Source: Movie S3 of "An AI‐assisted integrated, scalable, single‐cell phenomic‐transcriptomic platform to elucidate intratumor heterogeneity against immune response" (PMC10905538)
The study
The authors pair human natural killer cells (NK-92MI line) with patient-derived head and neck squamous cell carcinoma (HNSCC) cells in a microfluidic chip with hundreds of small traps, follow each trap by live confocal imaging, and compare ten tumour lines.

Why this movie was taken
It is an example of one trap at an effector-to-tumour ratio of 3:1, three NK cells held in close contact with one HNSCC cell. Which tumour line is shown is not stated. NK cells are labelled blue (CellTracker Violet) and the tumour cell red (CellTracker Orange); green is a caspase-3/7 reagent that reports apoptosis in either cell type; grey is brightfield, showing the trap. It is a single crop (56 x 72 pixels) from a stitched image of the chip, under slow medium flow. In these experiments images were taken every 20 min for 24 h, which fits the 73 frames. No clock or scale bar.

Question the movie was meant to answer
What happens to the tumour cell and the NK cells over the recording, and does the caspase signal change, when and in which cell?

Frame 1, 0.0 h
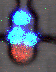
Three NK-92MI cells are packed against a single HNSCC cell in a trap that keeps them together while medium flows slowly past. NK cells normally test a target through activating and inhibitory receptors. If activation wins, they form an immune synapse and release perforin and granzymes, which can switch on caspase-3 in the target; death-receptor ligands offer a slower route. NK-92 cells are known to lack most inhibitory KIRs, and the MI line makes its own IL-2, so neither should limit them here. The experiment asks whether this tumour cell is killed or resists, and whether the effectors survive.

At the start the tumour cell looks intact: it is rounded, fills the trap's closed end and retains its CellTracker Orange. Two NK cells press against its exposed side, while the third sits behind them, apparently without direct contact. Contact alone does not show that a lytic synapse has formed.

The tumour cell has no coherent caspase-3/7 signal, only isolated specks like those in the empty background. All three NK cells, however, already give strong signal in the caspase channel. Simultaneous apoptosis in all three is possible, but their compact, whole outlines and matching signal make spillover from CellTracker Violet or reagent background at least as likely. Changes from this baseline will therefore be more informative than its level.

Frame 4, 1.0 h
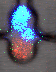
The NK group is loosening its hold on the tumour cell, with no sign yet of a lethal hit. One of the two front NK cells withdraws over successive frames, most clearly in the last 20 min, and ends packed against the rear NK cell. That leaves a gap over half of the tumour cell's exposed face, while the other front cell still touches it. NK cells actively crawl and often detach after brief contacts that do not trigger a stable synapse, so active disengagement is plausible. Medium flow or rearrangement within the trap could also have shifted the cell, and detachment alone cannot tell a failed contact from one that already delivered granules.

The tumour cell stays rounded and keeps most of its CellTracker Orange, although its exposed side looks somewhat fainter. Its caspase-3/7 specks remain scattered and do not build up. The NK cells stay whole with persistently strong caspase-channel signal, which still favours spillover or background over synchronous apoptosis.

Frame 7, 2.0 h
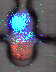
The NK cells are re-engaging the tumour cell: the front effector, confined to one side at 1.0 h, now seems to spread as a thin layer across most of the exposed face, closing the gap. Its signal turns patchy by 1.7 h and the broader contact appears only at 2.0 h. Spreading on a target often accompanies synapse formation, but the polarised granules that would show it are not visible here. The two rear cells also reorganise, one rounding up brightly while its neighbour becomes dimmer and patchier.

In the front cell, CellTracker Violet and caspase-channel signal weaken together, as expected if spillover dominates; thinning, a focus change or dye leakage could contribute.

Caspase-channel specks now line the NK–tumour border. They could be overlying NK cell or early tumour caspase activity, but appear in only one frame, while the tumour body keeps its CellTracker Orange and stays largely caspase-negative. A gap opens behind the tumour cell, suggesting slight displacement or shrinkage, although focus also shifts.

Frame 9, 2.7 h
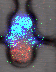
The NK cells keep shuffling across the tumour cell rather than settling into one stable contact. The broad front layer seen at 2.0 h breaks up within 20 min, leaving NK signal at one flank of the tumour face and a second cell nearer the opposite wall. By 2.7 h the effectors reach both flanks, with only sparse signal across the middle. Active crawling and repeated probing would explain this, though crowding and flow could contribute, and 20-min sampling prevents secure tracking of each cell.

The compact, bright rear mass resolves into two touching lobes, so the earlier "rounding up" was probably partly two overlapping cells.

Caspase-channel specks at the border shift with CellTracker Violet and do not advance into the tumour cell, which favours overlying NK signal over early tumour apoptosis. The tumour cell keeps its rounded body and CellTracker Orange, and the gap behind it narrows, making displacement likelier than progressive shrinkage. No lethal hit is evident yet.

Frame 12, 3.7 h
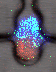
One NK cell now seems to keep a foothold on the tumour cell, instead of the effectors only shuffling across it. By 3.0 h NK signal reaches down the flank opposite the one that was more heavily covered at 2.7 h, between tumour cell and trap wall. It stays there through 3.7 h, though it reaches less deep, while the first flank largely clears. A contact held for about 40 min allows time for synapse formation and granule delivery, but a cell simply wedged there would look the same.

The tumour cell keeps its CellTracker Orange and develops no spreading caspase-3/7 signal; specks within it remain few and scattered, and those on the occupied flank coincide with NK signal. The gap behind it closes at 3.0 h and then reopens, so shifting or deformation under NK crowding still explains it better than apoptotic shrinkage.

The rear NK cells become patchier in CellTracker Violet and the caspase channel together, again favouring spillover; flattening, focus or dye loss could cause the dimming.

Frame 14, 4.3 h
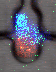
The NK cells now divide between holding and roaming. One effector keeps its foothold on the tumour cell's flank, now for about 80 min, while a rear cell seems to leave that side. The brightest rear lobe lies against one wall at 3.7 h and is across the chamber by 4.0 h. By 4.3 h it stretches along the opposite wall toward the trap neck, emptying the space behind the foothold. Active crawling fits this elongation, although flow, or one cell dimming as another brightens, could mimic it. If it is crawling, that cell is alive despite its strong caspase-channel signal, further favouring spillover over apoptosis.

The lasting contact gives ample time for granule delivery, yet the tumour cell keeps its rounded size and CellTracker Orange. Its caspase-3/7 specks stay isolated and change position between frames. Either no effective hit has been delivered, caspase activation is delayed, or this cell is resisting; these frames cannot separate those possibilities.

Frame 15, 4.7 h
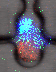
The roaming NK cell has stopped stretching and drawn itself into a broader, more compact body. Relative to the trap walls, it has gained no ground toward the neck since 4.3 h but has widened away from the wall, so it is not leaving. NK cells alternate between elongated crawling and rounded pauses, and a pause fits; overlap with a neighbour or a focus change could look similar.

Its caspase-channel signal becomes more continuous as it compacts. A thicker cell would give more spillover, but caspase activation with early apoptotic rounding cannot be excluded from one frame. No fragmentation is visible, and persistence would matter more than this one rise.

The other effector keeps its flank foothold, now for about 100 min, reaching about as deep as before. The tumour cell still retains its CellTracker Orange and rounded body, with only isolated caspase specks, so prolonged contact has not yet produced visible killing. The slightly wider gap behind it falls within its earlier shifting.

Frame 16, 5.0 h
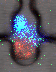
The roaming NK cell keeps changing shape instead of progressing into apoptosis. After the broad, compact pause at 4.7 h, it settles back against the wall and becomes somewhat longer along it, with little net gain toward the neck. Its caspase-channel signal stays strong but becomes patchier around the edges, along with CellTracker Violet. The fuller signal at 4.7 h was therefore more likely cell thickness or focus than a new wave of caspase activity. Renewed shape change fits a living, crawling cell, although flow or crowding could also deform it.

The other effector still holds the tumour cell's flank after about two hours, reaching just as deep, though its signal is thinner at the deepest part of that contact. The tumour cell's size, CellTracker Orange and the gap behind it are essentially unchanged. Slightly more caspase specks lie over it, but they remain isolated. Such specks have been several times denser over this cell than over empty background from the earliest frames, so they probably mark a dim, steady signal in the cell, such as unreacted reagent or autofluorescence, and do not show that execution has begun.

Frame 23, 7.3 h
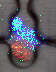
The NK cells keep their division of labour, one bound to the tumour cell and others shuffling behind it, with no clear sign of killing. The flank foothold persists at similar depth, about 4 h after it appeared. A wait this long does not by itself mean failure: NK-92MI cells confined with MCF7 breast cancer cells in microwells took about 6.5–8.4 h on average to the first target lysis (PMC5562680). Confinement could also hold this cell there without a working synapse.

The roaming cell broadens at 5.3 h, narrows, then stays compact near the same wall. Without fragmentation or a sustained caspase rise, a rounded pause remains likelier than apoptosis. The two effectors nearer the tumour cell are distinguishable at 6.0 and 7.0 h; by 7.3 h they form a band toward the foothold, leaving the opposite half of the tumour face sparsely covered.

The tumour cell keeps its rounded size and CellTracker Orange. Caspase specks over it fluctuate, and those at 7.3 h, including some near its exposed face, are only at the top of the earlier range. This could be early activation, but the specks remain isolated and must persist to count.

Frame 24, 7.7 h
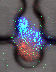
The tumour cell is still not progressing into apoptosis: the rise in caspase specks at 7.3 h has not held. Fewer lie over its body at 7.7 h, and they sit in new places. A sparse scatter that is denser than the empty background but does not accumulate fits noise on a dim, steady signal better than executioner caspase activation, which normally builds up across a cell. Its rounded size, CellTracker Orange and the gap behind it are essentially unchanged.

The effectors nearest it have loosened their compact band. Signal between them becomes sparse, while thin NK signal extends farther over the middle of the tumour face, perhaps renewed probing, although a focus change could also spread and dim it. Caspase specks at this border mostly overlie NK signal. The flank foothold reaches about as deep but looks patchier, so its contact may be weakening.

The roaming cell stays whole, compact and strongly labelled against its wall, consistent with a continued pause.

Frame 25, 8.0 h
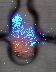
The NK cells are still redistributing across the tumour cell. The diffuse effector signal that lay over the middle of its face at 7.7 h now gathers more toward the wall below the roaming cell, leaving two arms with a sparser seam between them. An effector crawling sideways to probe the opposite shoulder would explain this, though overlap or focus could also redistribute the signal. The whole trap has shifted in view; relative to its walls, the roaming cell has hardly moved and remains whole.

The flank foothold reaches about as deep as before, but its tip is denser, which weakens the suggestion at 7.7 h that this contact was failing.

Caspase specks over the tumour cell increase again, several along the flank away from the foothold and a few over brighter patches of CellTracker Orange. This second rise in 40 min keeps early activation possible, but the specks remain discrete and the cell keeps its size and rounded outline, so fluctuating background still fits. A sustained, spreading signal would be needed to call apoptosis.

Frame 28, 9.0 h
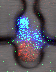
The tumour cell is still withstanding the NK cells, and the second rise in caspase specks has faded like the first. They thin out over its body by 8.7 h and stay few at 9.0 h. Caspase-3/7 reagents of this kind usually release a dye that stays in the cell after cleavage, so a signal that comes and goes argues for noise rather than early execution. The cell keeps its size and rounded outline, and its CellTracker Orange looks more even.

The foothold has now lasted about six hours at similar depth. Its tip is patchier again, so the denser tip at 8.0 h was probably fluctuation rather than firmer contact. The seam between the two nearer effectors fills at 8.3 h and reopens by 8.7 h, suggesting local jostling more than steady crawling to the other shoulder.

The roaming cell ends compact and bright, more distinct from the effector below. It remains whole, so a rounded pause still fits, but its caspase-channel signal cannot exclude stress or early apoptosis.

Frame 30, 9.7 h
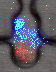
The tumour cell is still holding out, while the roaming NK cell may be ending its pause. That effector stays compact and distinct through 9.3 h, then by 9.7 h tapers along its wall toward the tumour cell, its dense signal blending into the effector below. Resumed crawling would explain this and weakens the case for early apoptosis, since the cell stays whole and changes shape. Its strong caspase-channel signal shows no separate rise, but overlap with its neighbour could mimic the tapering.

The foothold persists at similar depth. Its end gathers into a denser patch beside the wall at 9.3 h and spreads again by 9.7 h, so the contact fluctuates without clearly advancing or releasing.

The tumour cell seems to sit slightly deeper in its pocket, with a narrower gap behind it, within its earlier shifting. It keeps its size and CellTracker Orange. A few caspase specks near its rear at 9.3 h do not accumulate, so no execution is evident.

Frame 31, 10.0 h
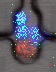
The tumour cell has drawn in, the first clear change in its size. Its CellTracker Orange area falls by about 15% in 20 min, the largest such drop so far, mostly because its NK-facing edge retreats deeper into the pocket. The dye is no dimmer where it remains, so loss of label or focus explains this poorly. Contraction is likely, though turning or compression in the trap could reduce the visible area too. One frame cannot show whether it will last. Several caspase specks lie along the exposed face, but they are discrete and no more frequent than before, so they do not show execution.

The effector behind that face becomes more strongly labelled in CellTracker Violet and the caspase channel together and covers more of the border, as if it is spreading into the space given up by the target. Thickening or a focus change could add to this; the paired rise again fits spillover. The flank foothold remains at about the same depth.

The roaming NK cell did not continue toward the tumour cell. Measured against the trap walls, it now reaches slightly nearer the neck, and a narrow waist separates it again from the effector below. The taper at 9.7 h was therefore probably a brief extension or overlap with its neighbour. Its whole outline and lack of a separate caspase rise still argue against progressing apoptosis.

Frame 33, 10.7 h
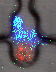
The tumour cell stays contracted, so the drop in size at 10.0 h was not a passing shift. Its CellTracker Orange area at 10.3 and 10.7 h remains about 15% below that at 9.7 h, while the cell sits slightly deeper in its pocket and draws off the wall opposite the foothold. Loss of ions and water early in apoptosis could shrink it this way; pressure from NK cells or stress in the trap could too. Its Orange label is more uneven but not weaker overall. A few caspase specks lie over its body at 10.3 and 10.7 h, within their earlier range, so there is no sign of executioner caspases yet.

The two nearer effectors now form an almost continuous, patchy layer across the tumour face, occupying the space in front of the smaller target, while the flank foothold reaches no deeper. The roaming cell stays whole and compact.

Faint CellTracker Violet in the side gap next to the foothold, with a few caspase-channel specks, is not a new protrusion. It has been there since the first frames, so a lasting process, shed material or scattered light from the bright NK cells would each explain it.

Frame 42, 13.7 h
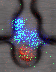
The tumour cell is contracting further and may be entering apoptosis. Its CellTracker Orange area holds at about 15–20% below the 9.7 h size through 11.7 h, drops again at 12.0 h, and by 13.7 h is about 37% smaller. The cell becomes a compact ball, pulled away from the base and side walls, and darkens in brightfield with a dense rear edge. The Orange left in it is undiminished, so gross membrane rupture is unlikely. Such shrinkage can precede and proceed without caspase-3 activity: in other cells the apoptotic volume decrease is caspase-3-independent (PMC3901126).

Caspase-3/7 specks stay low through 13.3 h, then become more numerous and cluster in its rear half at 13.7 h. Contraction followed by a first caspase rise would fit delayed death after hours of NK contact, by granules or death receptors. The specks are still discrete, though, and stress from confinement remains possible.

The effectors do not let go. The foothold reaches as deep along the trap wall as before and NK signal still covers the tumour face; it is the shrinking target that withdraws from the flank contact, leaving the foothold only at its shoulder. The roaming cell stays whole and compact.

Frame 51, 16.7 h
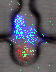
The tumour cell is probably now in apoptosis: its caspase-3/7 signal is building instead of fading like the earlier rises. Specks are still separate at 14.0 and 14.7 h, begin to join in its rear half by 15.3 h, and form larger patches in its middle and toward the foothold flank by 16.7 h, about twice as dense over its body as at 13.7 h. Most of this lies over the tumour body, beyond the dense NK signal, so overlying effectors cannot easily explain it. Gradual build-up over more than an hour fits executioner caspases cleaving the reagent, though NK granules, death receptors or confinement stress could each be the trigger.

The cell stays contracted but does not shrink further. Its CellTracker Orange becomes paler and more diffuse, perhaps from dye leakage, bleaching or focus, yet enough remains to argue against complete rupture.

The NK cells stay on their target while this happens. The effector on the foothold side still reaches the tumour's shoulder at full depth at 16.7 h, and its neighbour still covers much of the face, only slightly thinner in the last frame. The roaming cell merges visually with its neighbour along the wall; neither fragments, and their caspase-channel signal shows no separate rise.

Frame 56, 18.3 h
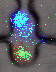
The tumour cell is now very likely executing apoptosis, and the NK cells are leaving it. Its caspase-3/7 signal has spread through the middle and foothold side by 17.0 h, holds there for an hour, then doubles and merges into a strong central patch at 18.3 h. That persistence, well clear of the NK cells, is what accumulating cleaved reagent should produce. The trap walls stay equally sharp, so a focus change explains the jump poorly.

In the same 20 min CellTracker Orange falls by about a quarter even where caspase signal does not cover it, and the cell's dark body clears in brightfield. Abrupt dye loss and clearing suggest that its membrane is beginning to fail, though no membrane-integrity dye confirms this.

The foothold, held for about 14 h, recedes step by step from 17.3 h and has left the tumour's shoulder by 18.3 h; NK signal over the rest of the face thins from 17.0 h. NK cells often detach from dying targets, though flow could also pull them away. The effector that shared the wall with the roaming cell moves up and merges with it into one rounded, bright body near the neck. Total NK label is unchanged, so gathering or overlap explains its brightness better than a new caspase rise; early NK apoptosis cannot be excluded.

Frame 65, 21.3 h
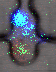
The tumour cell has passed its caspase-3/7 peak and is probably in late apoptosis with a leaking membrane. The strong central patch persists at 18.7 h, so the jump at 18.3 h was real. It then breaks up from 19.3 h and shrinks to a sparse cluster by 20.7 h, with no lasting recovery at 21.3 h. Cleaved dye normally stays in an intact cell, so gradual loss suggests escape through a failing membrane (secondary necrosis). Bleaching could contribute, but the bright NK body does not dim in parallel.

CellTracker Orange falls before the caspase signal does: most of it goes in the drop at 18.3 h and the following hour, after which it stays low. What remains is faint and lies mainly on the side away from the former foothold. It does not reappear where caspase signal clears, so masking cannot explain its loss. No fragmentation is resolved.

The effectors do not re-engage. One patchy NK area stays behind the former foothold side, while the body near the neck remains compact, rounded and bright for three hours without a further caspase rise. The third NK cell can no longer be told apart; it may lie over or under the bright body. A prolonged pause fits, but stress or apoptosis cannot be excluded.

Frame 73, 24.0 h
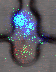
The tumour cell ends the recording as a probable apoptotic remnant, with no recovery and no second wave of caspase activity. Its caspase-3/7 signal thins to scattered specks by 22.3 h and then stays low, about a quarter of the peak and still above its level before death; the small central cluster at 24.0 h is within frame-to-frame flicker. Faint, uneven CellTracker Orange persists without a clear further fall, so the membrane leak, though supported by the abrupt dye loss at 18.3 h, remains unproven. A partly leaky corpse fits, but no membrane-integrity dye is present to decide.

The NK cells do not re-engage. The patchy NK area along the former foothold side shifts little and looks denser at 24.0 h, perhaps through overlap. The compact body near the neck stays whole and rounded, and its caspase-channel signal fluctuates without a sustained rise. Neither continued survival nor slow apoptosis of the effectors is established.

Overall, the tumour cell contracted from 10.0 h, its caspase activation built up from about 14 h and peaked at 18.3–18.7 h, and the effectors stayed in contact until about 17 h. This fits delayed NK killing, but without an NK-free trap, stress from confinement cannot be excluded.

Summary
NK cells kill by contact, releasing perforin and granzymes or engaging death receptors; either can activate caspase-3/7 in the target. Here three NK-92MI cells begin packed around one rounded HNSCC cell. Over the first hours they loosen and shuffle across its face. From about 3 h one keeps a foothold on its flank, while another stays mostly behind, changing shape along the trap wall. Until 9.7 h the tumour cell stays nearly full-sized, its CellTracker Orange fades only slowly, and its caspase specks come and go.

It contracts by about 15% at 10.0 h and by about 37% by 13.7 h, with the NK cells still in contact. Caspase-3/7 signal builds from about 14 h and joins into patches by 16.7 h. The NK cells withdraw between 17.0 and 18.3 h. At 18.3 h caspase signal doubles to its peak while CellTracker Orange drops abruptly. Caspase signal then thins to scattered specks by 22.3 h. The NK cells do not re-engage through 24 h, and none visibly fragments, though only two NK bodies can be told apart after 18.3 h.

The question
The movie answers partly. The tumour cell very probably dies by apoptosis: it contracts from 10.0 h, its caspase-3/7 signal accumulates from about 14 h, persists at 17.0–18.0 h and peaks at 18.3–18.7 h, well clear of the NK cells. The abrupt Orange loss at 18.3 h suggests membrane failure, but without a membrane-integrity dye lysis is unproven.

The NK cells are strong in the caspase channel from the first frame, as they are in the companion 1:1 and 2:1 movies. This signal never clearly rises beyond what their CellTracker Violet level predicts, so spillover is likely and no NK caspase activation is detected, though a modest one could be hidden. Shape changes suggest some early survival. One trap without an NK-free control cannot prove NK killing over confinement stress.

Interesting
First, the foothold lasts about seven hours before contraction begins, and contraction precedes caspase build-up by about four hours. Long waits are known for this line: confined NK-92MI cells took about 6.5–8.4 h to a first MCF7 lysis (PMC5562680). NK-92 granzyme B activates caspase-3 in HeLa cells within about 6 min (PMC6092488), so a slow build-up here points to late or weak granule hits, or to death receptors. The companion 2:1 movie shows the same order, contraction over 11–13 h and caspase from about 15.3 h. The order is fairly secure; the mechanism is a guess. Perforin inhibition, FasL/TRAIL blockade and a granzyme B reporter, with NK-free traps, would separate these.

Second, the NK cells leave around the caspase peak: withdrawal starts at about 17 h, when the signal is established, and completes as it doubles. In the 2:1 movie the remaining NK signal also retreats to the neck at about 16.3 h as tumour caspase surges. A detachment signal from the dying target would explain both, but two traps make this only suggestive, and loss of the target's surface or flow could mimic it. Faster imaging with a caspase inhibitor in the target would test it.

Third, faint NK-labelled signal lies in the side gap beside the foothold from the first frames to the last, even after the foothold has gone. A moving protrusion is therefore unlikely; shed membrane or optical spread would explain it better. A membrane dye, higher resolution and altered flow would help.

